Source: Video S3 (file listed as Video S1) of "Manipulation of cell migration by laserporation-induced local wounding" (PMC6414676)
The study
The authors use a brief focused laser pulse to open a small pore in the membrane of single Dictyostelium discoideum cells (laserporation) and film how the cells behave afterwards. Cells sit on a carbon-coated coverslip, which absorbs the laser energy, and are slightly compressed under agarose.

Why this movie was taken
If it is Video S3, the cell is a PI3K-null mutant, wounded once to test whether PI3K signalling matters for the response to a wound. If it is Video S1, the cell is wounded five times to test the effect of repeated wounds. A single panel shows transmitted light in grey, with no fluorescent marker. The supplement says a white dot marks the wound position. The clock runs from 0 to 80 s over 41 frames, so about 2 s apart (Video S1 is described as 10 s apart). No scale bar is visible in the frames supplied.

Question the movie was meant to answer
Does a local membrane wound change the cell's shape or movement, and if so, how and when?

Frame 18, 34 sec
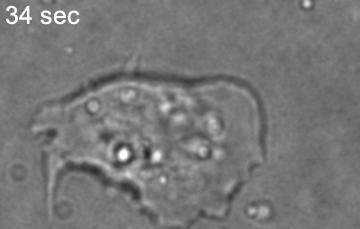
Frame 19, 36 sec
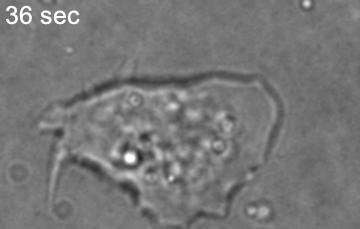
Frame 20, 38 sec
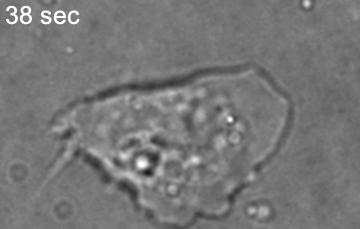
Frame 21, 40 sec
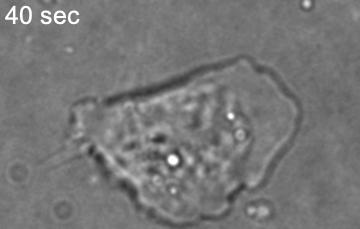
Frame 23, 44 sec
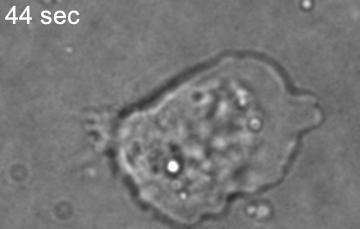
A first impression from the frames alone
The tail pauses and comes apart at about the spot where the laser hit, and a faint tether points back to it. Seen: the tail edge moves forward quickly from 36 to 40 s, almost pauses at 40-42 s, then the body pulls out of a pale knob that collapses into a tuft by 44 s. Judged by eye against fixed specks, the knob lies within about half a marker diameter of where the marker was drawn at 12 s. At 48-54 s a faint thin line extends back from the tail toward the same place. Inference: the cell may be held at the laser spot, either because the sealed wound membrane or plug sticks to the substrate or because the heated carbon is locally stickier. The cell may then leave that membrane behind. In that case part of the turn away from the wound would be mechanical (a pinned rear) and not only signalling. The notes explain tail release by ordinary adhesion failure and never compare it with the laser position.

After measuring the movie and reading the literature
Wounded cell's tail frays near the laser mark
In one laser-wounded amoeba the trailing edge frays close to where it was hit, which fits, but does not prove, the same paper's report that wounded membrane is left behind on the glass.

What is untested comes first: there is no membrane label and no unwounded cell crossing hit carbon, so whether wound membrane holds the tail cannot be decided from these movies.

A Dictyostelium cell hit near its left side at 12 s crawls right, and about 28 s later its tail frays close to the hit. After registering to substrate specks, which drift about 5 px while optical dust stays still, the pale knob at 40-42 s does overlap the marker. That is the part that holds, in 1 cell.

The rest is weaker than described. The "pause" is one 7-px step between 13-16-px steps; it vanishes at a stricter threshold and gives no plateau in the distance from mark to cell edge. The tail was held far longer, from 24 to 34 s, about 50 px away. The faint tether misses the marker centre by 9-12 px against a marker radius of about 11 px, and 28-33% of points in the swept area lie as close to its line. Other fibres are anchored elsewhere, and no residue above background stays at the mark.

In the five-wound movie, the same edge measure finds a clear hold at the mark for 1 of 5 wounds (wound 5), an ambiguous one for wound 2 and none for wounds 1, 3 and 4. So the measure can detect a hold, and most wounds lack one. The stream movie cannot be judged.

The idea itself is already published. In Fig 1A, both arrowed panels show debris at about the asterisk, one with a tail tether pointing to it, and the legend says the wound membrane may be discarded as the cell advances. The group's review states that wounded sites do not move relative to the substrate and are shed onto it, citing this paper; another paper reports that the plug persists. Fig 2 adds nothing on tails.

Wound-membrane retention (about 0.48) and ordinary retraction fibres crossing the mark by geometry (about 0.47) are close to even here. Sticky carbon is unlikely, since the coat is reported not to peel at wounding power.

The one unreported idea, that a pinned rear helps turn the cell, fails on timing: the right front was advancing before the wound and well before the rear reached the mark.

Verdict: a real but loose position match in one cell, an overstated pause, a retention idea already in the source figure, and no support for mechanical steering.

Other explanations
(1) Ordinary retraction fibres and tail release crossing the mark by geometry, about 0.47. For: hit near its left edge and leaving rightward, the rear had to cross the mark; 28-33% of swept points match the tether line as well; the longer stall and other fibres are elsewhere; 3 of 5 wounds in MOESM2 show no hold. Against: Fig 1A debris at the asterisks in 2 of 2 arrowed panels, and the wound 5 plateau. (2) Laser-altered, stickier carbon, about 0.04. For: strong focusing can peel the coat. Against: reported not to peel at wounding power; untested here. (3) Drift or marker-placement artefact, about 0.01 for drift, which was corrected; the offset between the drawn marker and the true laser spot is unknown.

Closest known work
Nearest: PMC6414676 (source, opened): debris left behind, wound membrane discarded; same process. PMC10886852 (review, opened): wounded sites do not move relative to the substrate and are shed onto it as cells migrate, citing the source; the central idea in print. Left as new: only that in one PI3K-null cell the tail knob overlaps the mark. PMC7226253 (opened): plug persists, wound region finally shed on the coverslip, citing the source. PMC5964096 (opened): coat not peeled at wounding power. PMC9895069 (opened): dividing cells also escape; traction upon wounding still to be examined. PMC4197445 (opened): nothing on shedding in the passages found. PMC12887596 (abstract only, not opened): Dictyostelium retraction fibres and migrasomes, the ordinary-fibre rival.

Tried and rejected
Residue at the mark: not above background. Rear stop at the mark: threshold-dependent, no plateau in distance to edge. Tether aim as proof of anchoring: 28-33% of swept points match. Wound 2 as a repeat: downgraded from a hold, judged by eye, to ambiguous after measurement. Pinned rear causing the turn: rejected on timing. Whole-cell centroid: segmentation too noisy, not used.

